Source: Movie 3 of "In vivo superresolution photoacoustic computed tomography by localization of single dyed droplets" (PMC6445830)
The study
PACT fires laser pulses into tissue and detects the ultrasound that light-absorbing material emits; its resolution is limited by acoustic diffraction. The authors inject oil droplets (about 4–30 µm) carrying the near-infrared dye IR-780 into the blood of live, anaesthetised Swiss Webster mice, and test whether localizing single droplets can sharpen the images.

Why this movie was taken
It illustrates how an image of the cortical layer is built from droplet positions. The brain is imaged in the horizontal plane through the intact skull (scalp opened), at 780 nm and 20 Hz for half an hour, with repeated droplet infusions. Single droplets are picked out of frame-to-frame differences, and each is drawn as a small spot at its fitted centre. White on black is therefore computed droplet positions, not raw signal; spots appear to be accumulated over time. Single panel. The printed clock, 00:00 to 19:00, is probably min:s, but its units are not stated. No scale bar.

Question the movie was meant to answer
What spatial pattern, if any, do the localized droplet positions form as more are added?

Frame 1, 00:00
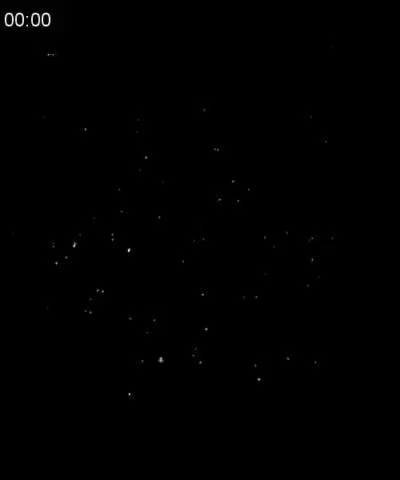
The system is the blood supply of the mouse cortex, seen from above through the skull. In rodents, surface arteries branch across the cortex and send arterioles down into capillary beds, from which venules return blood to surface veins and the midline sinuses. Blood is packed with haemoglobin-bearing red cells, so vessels normally appear as continuous absorbers, and neighbours closer than the acoustic resolution merge. The oil droplets, made conspicuous by IR-780, act as sparse tracers that should be confined to vessel lumens. Since mouse capillaries are only about 4–6 µm wide, the smallest droplets might squeeze through, while larger ones probably lodge in arterioles or capillary entrances. Frame differencing favours droplets that move, arrive or leave, so one that stays stuck would drop out. The experiment asks whether accumulated positions trace the vessels.

At the start, few droplets have been recorded: several dozen isolated spots are scattered widely, with some close pairs and small clusters but no continuous line. Droplets have therefore probably already reached many cortical territories, but too few to outline a vessel or distinguish artery from vein. The close pairs could be one droplet caught twice, two droplets in one vessel, or chance. False detections are also possible, and one frame cannot show flow direction or speed.

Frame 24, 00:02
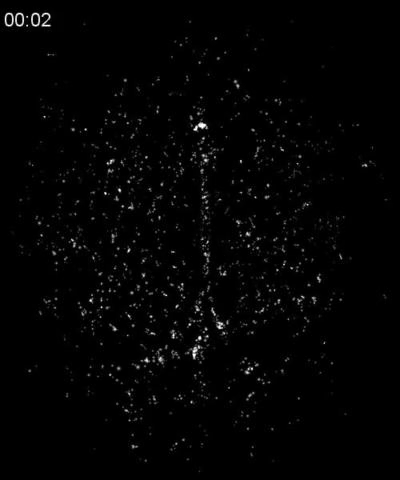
The cortical circulation is now carrying enough droplets to reveal a large vessel. Positions crowd into a nearly straight midline band that splits at its posterior end into two diverging arms, one short and dense, the other running on into a lateral cluster. This layout matches the superior sagittal sinus meeting the transverse sinuses, the main venous outflow of the dorsal cortex.

Droplets filled the two hemispheres and parts of the posterior arms first; the midline stayed sparse, then thickened rapidly late in the interval. That order fits arterial delivery followed by venous collection, which would mean some droplets, probably the smaller ones, had crossed the capillary bed. However, recirculating droplets or variable detection could give the same order, and the accumulated spots do not show flow direction.

Across the hemispheres, positions remain mostly separate, with only short hints of rows. Smaller vessels probably need more passages because each carries fewer droplets than the sinus, which pools drainage from many veins.

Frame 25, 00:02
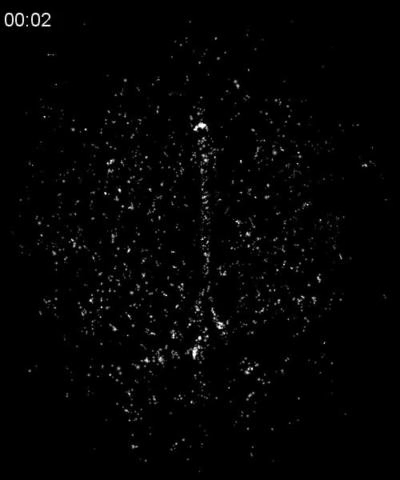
The cortical circulation changed little over this short interval, and droplets kept arriving throughout it. Of roughly 36 new positions, about half are scattered through the two hemispheres, while about a third fall in the presumed superior sagittal sinus, including the stretch just behind its anterior end. The dense arc capping that end gains slightly on one side. No hemispheric row becomes a continuous vessel.

The sinus is a narrow strip, so a third of the new positions makes it far the most heavily sampled vessel for its area. This fits a channel that pools droplets draining from many veins, whereas the hemispheric droplets are divided among many small vessels.

The arc could mark a vein joining the sinus, or a place where droplets slow. It lies nearly 2 mm behind the olfactory bulb, too far back for the rostral confluence, which in mice lies where the sagittal sinus meets the rostral rhinal veins near the bulb (PMC10944460). A single lingering droplet localized repeatedly could also produce it, and accumulated spots cannot separate these or give flow direction.

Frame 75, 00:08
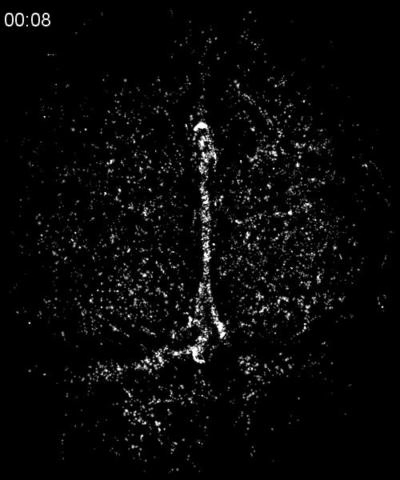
The dorsal sinuses now stand out as the main collecting vessels. Droplets have filled the presumed superior sagittal sinus into an almost continuous band, with sparse flanks that fit confinement to a lumen. At its posterior end, two arms are clear. One continues into a lateral limb matching a transverse sinus. The other stops abruptly short of a loose cluster on its side, perhaps because that drainage is smaller, deeper or poorly sampled.

Growth was gradual, as expected if each passing droplet samples one spot in a vessel. The hemispheres also gained positions, about twice as many on the side of the short arm, where an oblique anterior row is probably a cortical surface vessel. Short rows also appear in the opposite posterior cortex, but artery and vein cannot be told apart.

The dense anterior arc kept growing slowly, by about 60%, while the area filled in the sinus more than tripled. A lingering droplet may explain its dense early core, but the continued slow gain suggests that further droplets enter or slow there. A small hook beside the anterior sinus could be a joining vein or one slow droplet.

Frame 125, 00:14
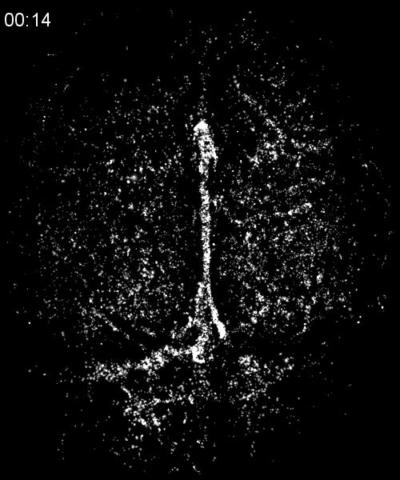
The cortical circulation is now delivering enough droplets to draw out smaller surface vessels as well as the sinuses. The oblique anterior row beside the short arm's side of the sinus has lengthened and meets a patch of converging positions. Short rows farther back in that hemisphere run roughly side to side, and an oblique row in the opposite posterior cortex is more continuous. These could be veins draining toward the sinuses or arterial branches; the positions alone do not distinguish them.

Positions accumulated gradually, with no sudden wave, so repeated passages are probably sampling fixed lumens. Between these rows the droplets remain scattered, probably in finer or deeper vessels.

The presumed superior sagittal sinus and both arms became denser without clearly widening, as confinement predicts. The short arm still stops abruptly, although droplets accumulated both at its tip and in the lateral cluster beyond. Poor sampling alone now explains that gap less well; the vessel may dive deeper, or droplets there may escape detection.

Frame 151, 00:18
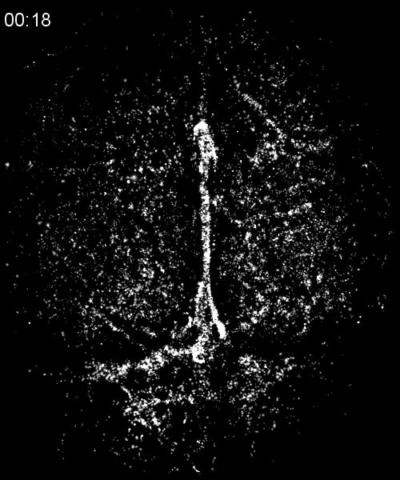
The cortical circulation is still sending droplets along the same routes, so repeated passages are refining the existing vessel map more than extending it. The clearest gain is the oblique anterior surface vessel, where new positions close gaps until it reads as a nearly continuous thin line. The oblique row in the opposite posterior cortex also fills in and reaches closer to the midline, as expected of a vein draining toward the sinus confluence, although an artery is not excluded.

The presumed sagittal sinus and its short arm become denser without obvious widening. The short arm is narrow, densely filled and continuous with the sinus, whereas the longer arm is broader and more sparsely filled. Droplets probably pass the short arm more often or linger there, but counts alone cannot separate traffic from speed. Its tip has not advanced, so extra sampling has still not bridged the gap.

A compact spot appears late, far lateral to the cortex; it could be a droplet outside the brain or a false detection.

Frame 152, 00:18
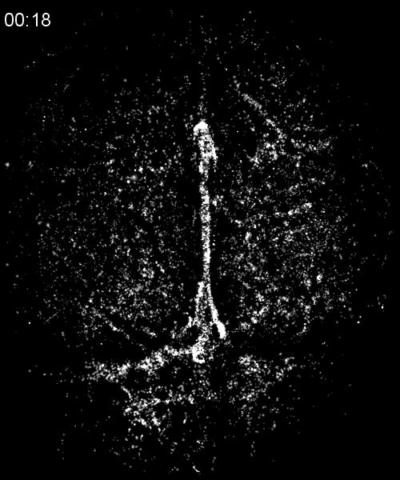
The cortical circulation shows no visible change over this short interval. The presumed sagittal sinus, its two posterior arms and the oblique surface vessels keep their course, width and gaps, no new vessel appears, and the short arm still ends in the same dense, blunt tip. The whole map dims at once by roughly a sixth, weak positions most, while almost nothing is added; because it affects every vessel together, it is a change in display and not droplets leaving or flow falling. A brief interval brings too few passages to resolve finer vessels between the rows.

One earlier reading needs adjusting: the two arms diverge nearly 2 mm anterior to the lateral limb that matches a transverse sinus, so the short arm is probably not a transverse sinus itself. The sagittal sinus may divide before its confluence, or a neighbouring vein may run alongside it at another depth; this horizontal projection cannot separate these.

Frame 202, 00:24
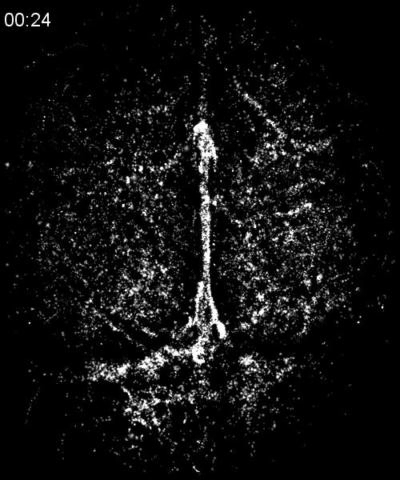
The cortical circulation is now adding most to its finer surface branches, while the large sinuses look well sampled. In the hemisphere opposite the short arm, droplets gradually string into an oblique row leading toward the anterior sagittal sinus, just behind its dense cap. This course suggests a cortical vein draining into the sinus, although the row fades near the midline and an artery remains possible. On the other side, short, roughly side-to-side rows sharpen, and the posterior cortex of both hemispheres becomes denser without resolving into lines, probably because fine vessels at several depths overlap in this projection.

The sinus, its arms and the dark strips flanking it barely change, so added positions remain within the same lumens. The short arm still ends bluntly, although the cluster beyond it gains positions.

A faint curved chain appears abruptly at the far posterolateral edge, its spots added one after another from back to front over about four frames. It is probably one droplet moving forward along a peripheral vessel, perhaps outside the cortex. If the clock counts seconds, it covers about 1.2 mm at roughly 3 mm/s, a plausible speed for a small vessel.

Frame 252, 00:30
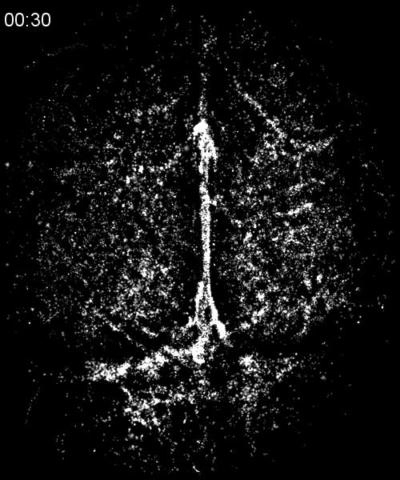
The cortical circulation is still feeding droplets through established routes, but enough have now passed to show connections at both ends of the presumed superior sagittal sinus. Ahead of the dense anterior cap, scattered midline positions gradually become a thin line joining it. The cap is therefore probably not the sinus's end but a junction, or a place where droplets lingered, with a smaller midline vessel continuing toward the olfactory region.

Posteriorly, positions fill the hook where the longer arm meets the lateral limb, making it a compact patch that fits a venous confluence. The short arm's tip also gains a faint fringe, and a thin trail extends laterally toward the oblique row in that hemisphere. This qualifies the earlier "blunt end": a cortical vein may join there, though the link is too sparse to be sure and flow direction remains unknown.

An anterior oblique row in the opposite hemisphere also strengthens. The sinus itself keeps its width, so the new positions still fit confinement to lumens.

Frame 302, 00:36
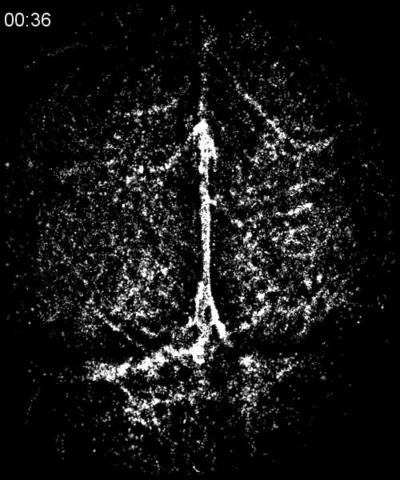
The cortical circulation is now sending enough droplets through its anterior branches to show them meeting the midline vessels, as expected of veins converging on a sinus. In the hemisphere opposite the short arm, the oblique row that used to fade near the midline gradually gains positions until it almost reaches the dense anterior cap. This supports reading the cap as a junction, with this row as a likely tributary. On the other side, the oblique surface vessel gains a sparse extension running forward and inward toward a small midline patch over the olfactory bulb. In mice the rostral confluence lies near the bulb (PMC10944460), so this vessel may drain forward toward it rather than back into the cap.

Farther back, the oblique posterior row and the lateral limb fill in along their existing courses, while the sagittal sinus keeps its width. The fine posterior cortical vessels remain unresolved. Convergence favours veins, but arteries can also run toward the midline, and the accumulated positions give no flow direction.

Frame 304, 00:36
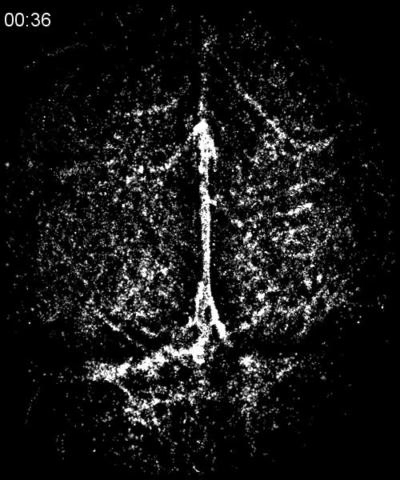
The cortical circulation shows almost no visible change over this brief interval. About thirty new positions appear, scattered through the two hemispheres and the dense lateral limb, and they form no new row. The sagittal sinus, its posterior arms and the oblique surface vessels keep the same course, width and gaps, and the faint link between the short arm and the oblique row beside it gains nothing clear. Droplets are therefore still arriving; passages through the well-sampled sinus mostly land on positions already drawn and add little that can be seen.

One earlier description needs refining: the longer arm is not uniformly broad and sparse, because its anterior part has a narrow, dense outer strand with a short side twig, and it becomes more diffuse only on nearing the presumed confluence. This could be a small vein running beside a wider channel and joining it, but overlap of vessels at different depths would look the same.

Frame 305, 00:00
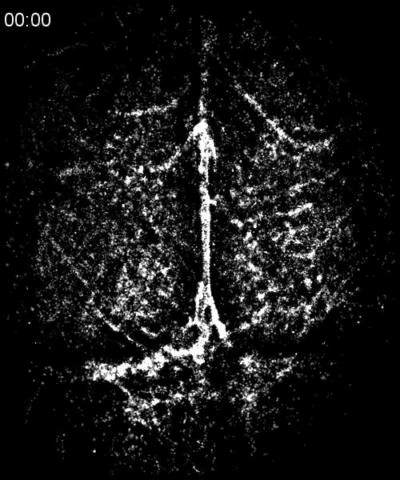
The cortical circulation has now carried enough droplets to trace a much longer posterior surface vessel. In the hemisphere opposite the short arm, the oblique posterior row continues forward and outward as a faint, thin line toward the lateral cortex, roughly doubling its traced length. A course converging on the presumed transverse sinus suggests a vein gathering lateral drainage, but a distal middle cerebral artery branch could run similarly. A fainter oblique line also emerges in the opposite lateral cortex.

The anterior oblique vessels become cleaner, and the posterior end of the longer arm resolves into a small loop around a gap, perhaps two vessels joining or overlapping in depth. The sagittal sinus keeps its course and width.

This single step changes the map about thirty times as much as the steps before it, just as the clock restarts at 00:00 while the map persists. The movie has therefore probably begun to pool a much longer stretch of recording into each step; it is not evidence of a burst of droplets. Scattered positions dim to roughly three quarters, which accumulation alone cannot do, so the display is probably rescaled as counts rise and density cannot be read as flow.

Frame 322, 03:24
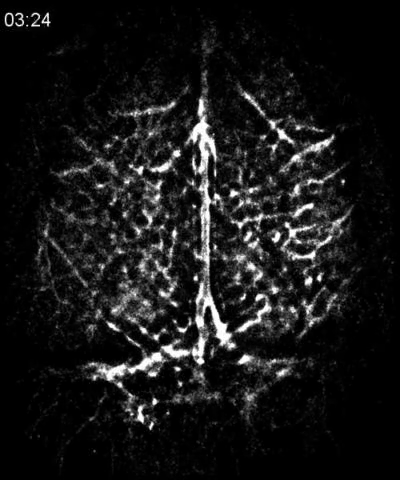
The cortical circulation has now carried enough droplets for finer vessels to separate within the diffuse patches of both hemispheres. Each step now adds twelve clock seconds, if the units are min:s, a hundred times more than before the clock restarted, so branches appear to form fast only because more passages are pooled. Beside the short arm, a side-to-side row becomes a long thin line, and neighbouring rows sharpen into branches that meet laterally. Opposite, scattered positions condense into short, beaded segments, and a fine lateral fan meets the outer end of the long posterior vessel. These are probably small surface vessels, or penetrating ones seen end-on as dots; single capillaries are not established.

The dense anterior cap resolves into separate strands, with the opposite hemisphere's oblique row and the hook converging on the midline, which strongly supports a junction. The oblique row near the short arm becomes a winding vessel leading almost to its tip, strengthening the case for a joining vein. The loop on the longer arm fades, leaving a narrow channel running straight to the confluence.

Isolated positions dim in step with accumulated time while repeatedly visited lumens stay bright, as expected of count scaling. The sinus does not widen, but its edges now stand out from a dimmer core.

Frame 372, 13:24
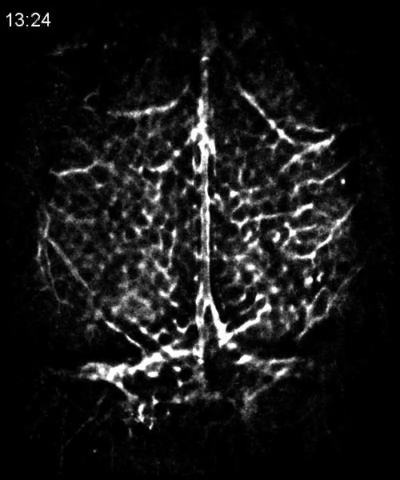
The cortical circulation is now being resampled along routes already found, so the vessel map is converging rather than growing. Droplets gradually close the gap between the winding vessel and the short arm's tip, giving a continuous connection. That arm therefore no longer looks like an isolated blunt end, and a joining cortical vein is the likeliest reading.

In the opposite hemisphere, the lateral fan and the diagonal vessel that meets it sharpen, while a faint, patchy stretch still separates that diagonal from the bright posterior row. In the companion raw recording of the same field, blood contrast shows this as one continuous vessel, and a droplet runs along it from the lateral cortex backward and inward, as expected of a vein. A short anterolateral row also becomes a continuous line. Between these vessels, droplets form a fine beaded mesh with dark gaps, too incomplete to identify as capillaries.

A compact midline spot appears early in this interval near the olfactory bulb border and then persists. It could be a vein entering near the rostral confluence, or one droplet localized repeatedly.

The sagittal sinus keeps brighter edges than core, perhaps because tributary streams stay near the wall or fast central droplets are missed.

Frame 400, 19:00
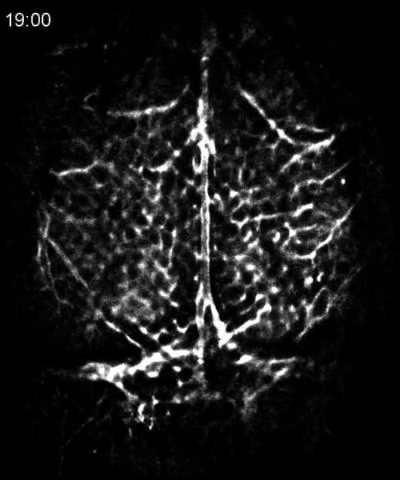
The cortical circulation shows no visible change over this interval. The sagittal sinus, its fork, the cortical branches and the lateral fan all keep their course, width and gaps, and the fine mesh between them gains no new links. If droplets were still passing, they were resampling lumens already mapped, which suggests the larger vessels are close to fully sampled. Few late droplets, or scaling that hides small additions, would look the same, so this does not show whether flow changed.

The droplets' accumulated pattern is therefore a branching vascular tree, with cortical vessels, probably many of them veins, meeting midline and posterior sinuses. The lateral cluster beyond the short arm now reads better as a sparser counterpart of the opposite transverse limb, still not continuously joined to the midline. Remaining dark gaps are not evidence of unperfused cortex: many capillaries probably exclude these droplets, and dense beds overlap in projection.

This map carries no flow direction, but in the companion raw recording of the same field single droplets move inward along the oblique anterior vessel on the short arm's side and along the long posterior vessel opposite. Those two are therefore probably veins; the other branches remain unassigned.

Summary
Blood carries the droplets through the cortical vessels, and each localization marks one point in a lumen. With enough passages, scattered points become a vessel map. At the first 00:00, droplets were isolated. By 00:02 they had crowded into a midline band matching the superior sagittal sinus, as expected where many veins pool their drainage. From 00:08 to 00:36, the sinus and its posterior fork filled without clearly widening, while surface vessels emerged more slowly as oblique rows, some reaching the midline.

The clock then returned to 00:00 with the map kept, and ran a hundred times faster per frame. The sudden sharpening there reflects more pooled recording, not a burst of droplets. By 03:24, finer branches had separated from diffuse patches, the dense anterior cap had resolved into joining strands, and a lateral fan met the long posterior vessel. By 13:24, a winding vessel had joined the short arm. The map was essentially unchanged at 19:00. Isolated points dimmed in proportion to accumulated time while repeated routes stayed bright, as count scaling predicts. The map itself carries no flow direction. In the companion raw recording of the same field, single droplets move inward along one anterior and one posterior cortical vessel, so those are probably veins; other branches remain unassigned.

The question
The movie answers this clearly at the level of pattern: the positions form a branching vascular network, with a midline trunk, posterior limbs and cortical branches. The first 00:00 frame shows only scattered points; 00:14 and 00:24 show the trunk, its fork and early rows. The second 00:00 frame begins to show longer cortical branches, 03:24 shows them continuous, and 19:00 shows the fullest tree. Fixed courses, narrow lines and dark flanks support confinement to lumens rather than random placement. The companion conventional recording shows the same sinus, fork and major cortical vessels in the same places, so the lines are real vessels.

It answers only partly how completely the vasculature is mapped. The fine mesh cannot be identified as capillaries, and dark gaps do not prove absent perfusion. In rat ultrasound localization, large vessels likewise fill within seconds while capillaries would need minutes to tens of minutes (PMC6385220). Cortical vessels measure about 110–150 µm across here against about 180–220 µm in the companion recording, a rough guide to the sharpening and not a formal resolution test.

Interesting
First, posterior drainage looks asymmetric: one transverse limb is dense and joined to the midline, while its counterpart stays sparser and unjoined at 19:00. One transverse sinus may dominate, or head tilt and depth may hide the other. The asymmetry is clear; its cause is uncertain. MR venography and repeat imaging at several tilts and in more mice would test this.

Second, parts of the sagittal sinus have brighter edges than core, clear by 03:24 and persisting to 19:00. Evenly mixed droplets in a round lumen should instead look densest along the core. Tributary streams may stay near the wall, or fast central droplets may be missed. My confidence is low. Tracking droplet speed across the sinus at a higher frame rate would separate these.

Third, the hemispheres filled before the midline between the first 00:00 and 00:02, when the sinus's share of new positions rose from about 4% to 14%. This suggests that some droplets crossed from arteries to veins. It is moderately plausible, but recirculation or arteriovenous shunts could contribute. Timed bolus injections of size-sorted droplets, with two-photon imaging of capillaries, would show which sizes pass and which lodge.

